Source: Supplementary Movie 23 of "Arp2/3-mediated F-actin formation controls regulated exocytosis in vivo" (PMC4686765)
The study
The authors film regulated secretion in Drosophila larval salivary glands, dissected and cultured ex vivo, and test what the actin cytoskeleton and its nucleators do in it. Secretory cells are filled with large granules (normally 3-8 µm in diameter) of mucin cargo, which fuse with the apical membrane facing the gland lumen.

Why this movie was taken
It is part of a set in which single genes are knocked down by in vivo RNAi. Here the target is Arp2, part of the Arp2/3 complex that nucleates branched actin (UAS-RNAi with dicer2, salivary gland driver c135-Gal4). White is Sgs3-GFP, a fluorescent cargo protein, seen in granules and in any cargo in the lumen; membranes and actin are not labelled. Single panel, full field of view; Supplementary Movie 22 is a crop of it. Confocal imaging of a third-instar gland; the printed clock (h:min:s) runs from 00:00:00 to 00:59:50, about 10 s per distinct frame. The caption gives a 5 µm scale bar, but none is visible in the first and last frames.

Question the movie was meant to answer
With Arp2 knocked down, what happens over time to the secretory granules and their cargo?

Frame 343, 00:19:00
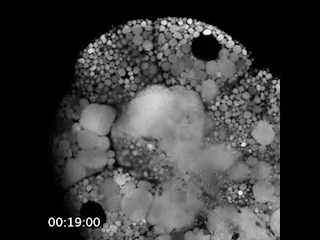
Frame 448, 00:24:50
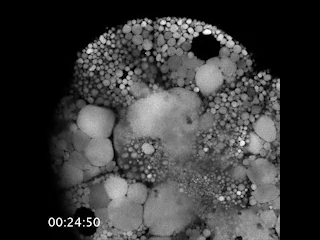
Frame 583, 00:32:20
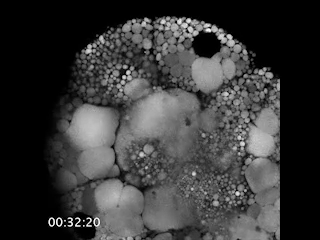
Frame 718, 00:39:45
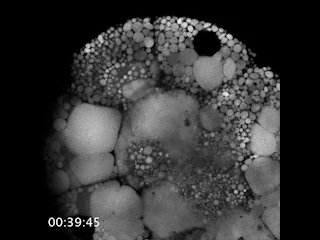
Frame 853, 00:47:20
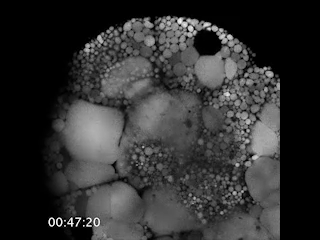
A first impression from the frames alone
The largest compartment becomes brighter than the lumen as it grows, so it is not simply in equilibrium with it. Seen: early in the movie the dim compartments and the lumen have similar Sgs3-GFP brightness. From about 30 min the left giant keeps growing, stays bright, and is clearly brighter than the smooth lumenal cargo, although it lies toward the darker edge of the field. Inference: a wide, persistent opening to the lumen should equalise the contents. A giant that grows while more concentrated than the lumen instead suggests a closed or resealed compartment fed by concentrated granules, or a very slowly mixing mucin gel. Lumenal dimming could come partly from the section grazing the lumen wall.

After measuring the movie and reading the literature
Trapped glue pocket ends up brighter than lumen
In one fly salivary gland short of a branched-actin factor, a swollen glue-filled pocket ends up brighter than the gland's central cavity, but much of this is the cavity dimming as the imaging plane leaves its middle, and whether the pocket is sealed off was never tested.

What is untested comes first: nobody has shown whether this pocket is open to the lumen. The movie has one plane and one colour, and the knockdown has no dextran, bleaching or z-stack data in what I read. No untreated gland was measured.

Salivary gland cells of the fly larva normally squeeze glue from large granules into a central lumen. With Arp2 reduced, fused granules swell instead. One giant pocket in one gland ends brighter than the lumen: it passes the lumen median near frame 440 and the brightest lumen patch near frame 545, ending 1.33 times the latter. Three of four other large compartments measured also end above that patch; the one touching the giant does not.

The title needs narrowing. The pocket starts dimmer than the lumen, not equal. It brightens in absolute terms only between about 23 and 34 minutes. Then its area doubles while its mean falls from 165 to 126, and the ratio climbs because the lumen dims faster. That lumen is a poor reference, because granule-filled cells take over its footprint, although its edge slope did not blur consistently.

Other movies give partial support. In Arp3 knockdown, with a broad lumen, one of two measured compartments climbs from 1.06 to 1.27 times the lumen median; the other equals it, and upper-field granules brighten slightly too. In WASp knockdown one compartment finally matches the lumen and another stays twice as bright. Latrunculin shows pockets above the lumen, shrinking to a small excess at the end. Cytochalasin does not beyond its first minutes. Touching compartments in the Arp2 gland keep sharp brightness borders.

I infer, at about 60%, that this giant exchanges little cargo with the lumen. Sealing, a narrow pore, or slow gel are not separated; full sealing is about 30%. Brightness is also not simply concentration: one granule flashed from 139 to 217 and was back at 142 in about 20 seconds, and the giant exceeded bright unfused granules. Changed GFP environment, focus or thickness may contribute.

The biology is mostly known. The source paper says some vesicles separated from the membrane, and the nearest study, PMC10501449, found more resealing after Arp3 loss. Neither, in what I read, compares compartment and lumen brightness; the source plots size for 90 seconds. What remains new is a brightness difference in few compartments, so I score it low. Supplementary Fig. 8 was read as legend only.

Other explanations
1. Lumen grazing alone, equal at mid-depth: about 25%. For: a check, invading cells. Against: Arp3 repeat with a broad lumen, and the giant's own rise 119 to 189.

2. Open but slowly mixing mucin gel: about 25%. For: gradient inside the giant (left 160, right about 100 at frame 461, perhaps a sloping wall) and a patchy lumen. Against: left, centre and right rise together within 1-2 min in frames 421-461. Not excluded without bleaching.

3. GFP environment (pH, hydration) rather than concentration, as a contributor: about 35%. For: one apical granule (n = 1 measured) jumps 139 to 217 and returns to 142 in about 20 s; the giant at 189 exceeds the granule 90th percentile 156, so feeding by granules at constant GFP brightness is not favoured. Against: small granules underfill the section and lie at other depths; pH unmeasured.

4. Giant moving into focus or thickening, as the cause of the 421-600 rise: about 30%. For: area and in-plane signal rise together, and a dim neighbour vanishes under a diffuse edge in frames 551-583. Against: the lower compartment holds at 146-154 in frames 421-461.

5. Bleaching or other signal loss: minor in Arp2; may matter in WASp and latrunculin, where lumen falls 166 to 47 and 152 to 59.

These overlap and do not sum to one.

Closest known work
Nearest: PMC10501449 (J Cell Biol 2023, passages opened). Same gland; Arp3 knockdown or CK666 gives pores that fail to expand or stabilise, kiss-and-run 50% and 42% v 23%, detachment, resealing, and stalled vesicles with ~0.5 um pores. It already holds the mechanism.

PMC4686765 (source, opened): swelling, failed release, occasional separation from the membrane.

What is left as new: only that a giant's cargo brightness can end above the lumen's, and that neighbouring compartments differ.

PMC10038153 (Swip-1, passages opened): normal pore formation, delayed expulsion; fused-vesicle expansion attributed to hydration. PMC9813115 (Rab26, abstract only): maturing granules acidify, a lead for rival 3.

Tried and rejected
Intensity region growing leaked and cut edges; replaced by a polar contour, loose after about frame 1000. Lumen edge slope showed no consistent blurring (0.182 to about 0.13, back to 0.195 per px), so this test did NOT support grazing. Feeding by concentrated granules is not favoured at constant GFP brightness. The first comparison script failed and was rerun. WASp compartment identity changes between frames 617 and 771, so only the last three time points are used. Arp3 late top-granule values and the latrunculin lumen maximum are not used, because their boxes probably include the compartment and the clock text.

